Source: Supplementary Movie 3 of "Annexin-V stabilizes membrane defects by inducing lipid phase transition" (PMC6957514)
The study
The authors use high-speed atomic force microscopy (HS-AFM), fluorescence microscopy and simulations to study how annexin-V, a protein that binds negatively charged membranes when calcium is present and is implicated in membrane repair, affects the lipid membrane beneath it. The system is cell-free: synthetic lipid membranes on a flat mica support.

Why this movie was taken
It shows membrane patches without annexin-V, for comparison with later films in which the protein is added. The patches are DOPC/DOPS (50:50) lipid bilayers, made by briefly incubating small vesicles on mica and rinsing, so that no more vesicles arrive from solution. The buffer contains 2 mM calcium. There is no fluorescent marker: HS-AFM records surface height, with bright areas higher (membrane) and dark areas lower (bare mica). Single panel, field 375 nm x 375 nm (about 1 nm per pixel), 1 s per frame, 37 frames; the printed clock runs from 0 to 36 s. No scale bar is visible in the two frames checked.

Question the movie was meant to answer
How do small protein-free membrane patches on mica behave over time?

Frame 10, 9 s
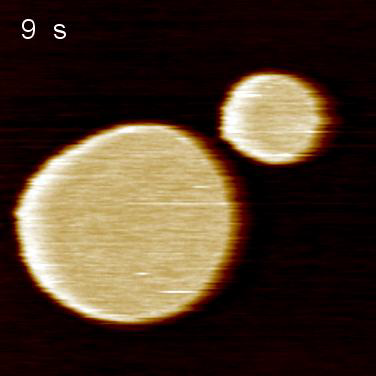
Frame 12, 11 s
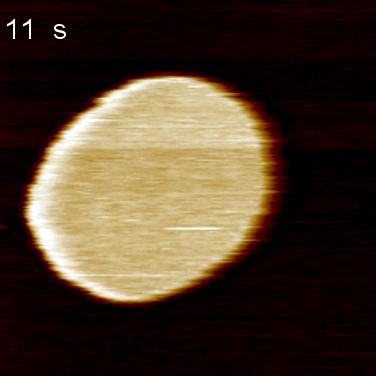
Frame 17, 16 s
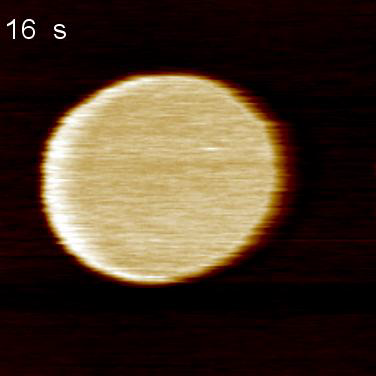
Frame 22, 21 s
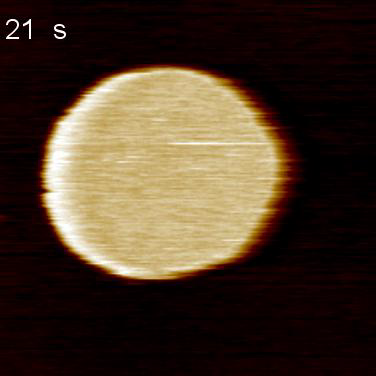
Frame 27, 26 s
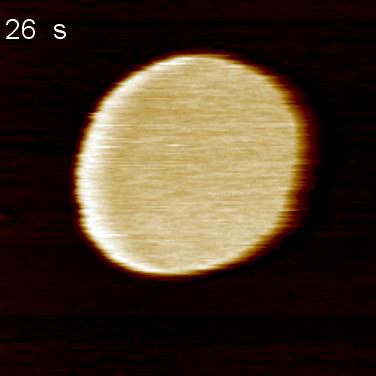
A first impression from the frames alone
After fusion the sheet keeps travelling along the old fusion axis until it covers mica the middle patch had occupied. Rounding alone should leave the centre near the area-weighted centre of the two parents. In the frames, the sheet's centre instead moves roughly 60-70 nm between 11 and 29 s (my reading from the contact sheets), close to the direction from the large patch to the lost middle patch. It stops once it overlies most of the middle patch's last footprint. Both parents had been moving roughly the opposite way before fusion. One guess is that mica recently covered by bilayer keeps a calcium or lipid layer that favours re-wetting, so the sheet follows a conditioned trail. Stage drift or tip drag could give the same path.

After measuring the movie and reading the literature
Merged membrane patch slides in two bursts
After two small membrane patches merge, the new patch slides about 65 nm across the mica in two bursts separated by a pause; the source paper already plots this, and in this single event the idea that the patch follows a trail left by its absorbed partner is not supported.

What speaks against the reader's explanation comes first. A general preference for mica that had carried membrane predicts that the fused patch keeps or increases its overlap with such mica. The overlap falls, from about 83% for an equal-area circle at the combined parent centre to about 63% at the end, because the patch gives up more than half of the large patch's equally recent footprint. A test over many fusions cannot be run here: this movie has one, and the three weak ones examined in movie 2 show no sustained travel toward the partner (0 of 3).

The motion is real. The patch centre travels 65 nm between 11 and 29 s, along 36 degrees, which matches the line between the parents. Measured from the combined parent centre the direction is 49 degrees, or about 43 after drift correction. But the travel is not continuous: a 30 nm burst well off the axis, about eight seconds of rest, a 48 nm burst near the axis, then rest.

Stage drift does not explain it. A faint feature at the left frame edge is found in 25 of 26 frames after fusion. It wanders upward by 11-14 nm overall but is still during the second burst, while the patch moves tens of nanometres. Left and right edges also advance in different frames. That the feature is fixed to the mica is inferred, since it is clipped by the frame. The parents, too, changed their separation by 25 nm before fusion, so patches slide individually.

Measurements favouring the trail idea should be stated. The patch ends on 0.92 of the absorbed patch's last footprint; random burst directions give at least 0.90 in only 2.8% of runs, and alignment within 13 degrees in 10%. These tests were chosen after seeing one event. The patch is large, and most steps to the right or upper right would have covered much of that footprint.

The cause of the bursts is untested. Edge pinning and release fits the uneven edges. The second burst opens in the two streakiest frames, so a tip disturbance may have released an edge, although speed and streaks do not correlate overall. Movie 4, which I first took as motion without fusion, is withdrawn because its patch follows a corner feature.

The source paper already plots this displacement with both bursts and plateaus in Fig. 3b and calls the patch diffusive. Supplementary text, peer review file and reporting summary add nothing on direction. What is left unreported is a direction in one event.

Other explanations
1. Conditioned trail (about 4%). For: 0.92 coverage of the middle footprint. Against: total overlap with previously covered mica falls from 83% for an equal-area circle at the combined centre to 62-63% at the end, because the large patch's equally recent footprint is given up; the top edge (y 46) overshoots the middle patch's last footprint. No residue is visible in high-gain frames. Not testable here: a residue thinner than the 8-bit display shows; many fusions.
2. Stage drift or drift correction (about 3% as the whole cause). Movies were drift corrected and about 11-14 px of upward drift remains. Against: landmark still in step 2, 25 of 26 frames, and unequal edge motion. Caveat: the feature is clipped by the frame edge; that it is one object fixed to the mica is inferred.
3. Tip disturbance or drag (main cause about 10%; contributor about 25%, overlapping with ordinary sliding). For: the two streakiest frames, 24 and 25 (8.7 and 9.8; others up to 6.6), open the second burst. Against: no speed-streak correlation over frames 14-37 (rho 0.22, p 0.29), and later fast frames are clean; parents moved the other way along the fast axis. Not testable: trace/retrace or a change of scan direction.
4. Late rounding (below 3%). It cannot move the centre of mass, and the pause separates it from the second burst (inference).

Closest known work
PMC6957514 (opened, source; nearest known): same film, same two-burst displacement plotted. Left as new: only the direction relative to the partner and the footprint overlap, in one event, which is too little for a claim.
PMC5449048 (opened, passages only; review of substrate effects): patches form and fuse on mica; no sliding of whole patches found there.
PMC9097520 (opened, passages only): lipid and polymer patch fusion, edge stability, pinning, at micrometre scale; no patch translation found there.
PMC6255864 (listing only, not opened): HS-AFM of annexin-V on membranes.
Seven searches returned nothing on directed travel after fusion or conditioned trails; this covers titles and abstracts only.

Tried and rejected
- Movie 4 as a case of motion without fusion: withdrawn. Its patch's vertical motion follows a corner feature (r 0.86; patch 22.7 px, corner 16.0 px), so much of it may be drift; its rightward shift comes with A5-era shrinkage from the left edge; before frame 10 there is no landmark.
- Stage drift as whole cause: rejected.
- Final coverage as a discriminator: weak, since any 50 nm step toward -15 to 60 deg from the plateau covers at least 67% of the middle footprint.
- Newly covered area: about half of it in frames 25-27 was formerly covered. This fits the trail idea, but is also expected for any move that way: 38-43% for 0-45 deg.
- Speed against scan streaks: no correlation.
- Movie 2, fusion B (frame 116): predicted centre (156.4, 228.8), seen (155.5-156.7, 228.4-229.6) in frames 116-121. Fusion C (frames 122-123): predicted (157.6, 237.0), seen (156.4, 238.6), later (159.3, 239.6); up to 3 px, slightly toward the partner, within segmentation scatter. Areas grow beyond the parents' sum. Fusion A: centre y 318 to 303 by frame 40, away from the absorbed cluster, but vesicles add area.
- Failed runs: a check (script error); fusion A segmentation in a check after frame 8.

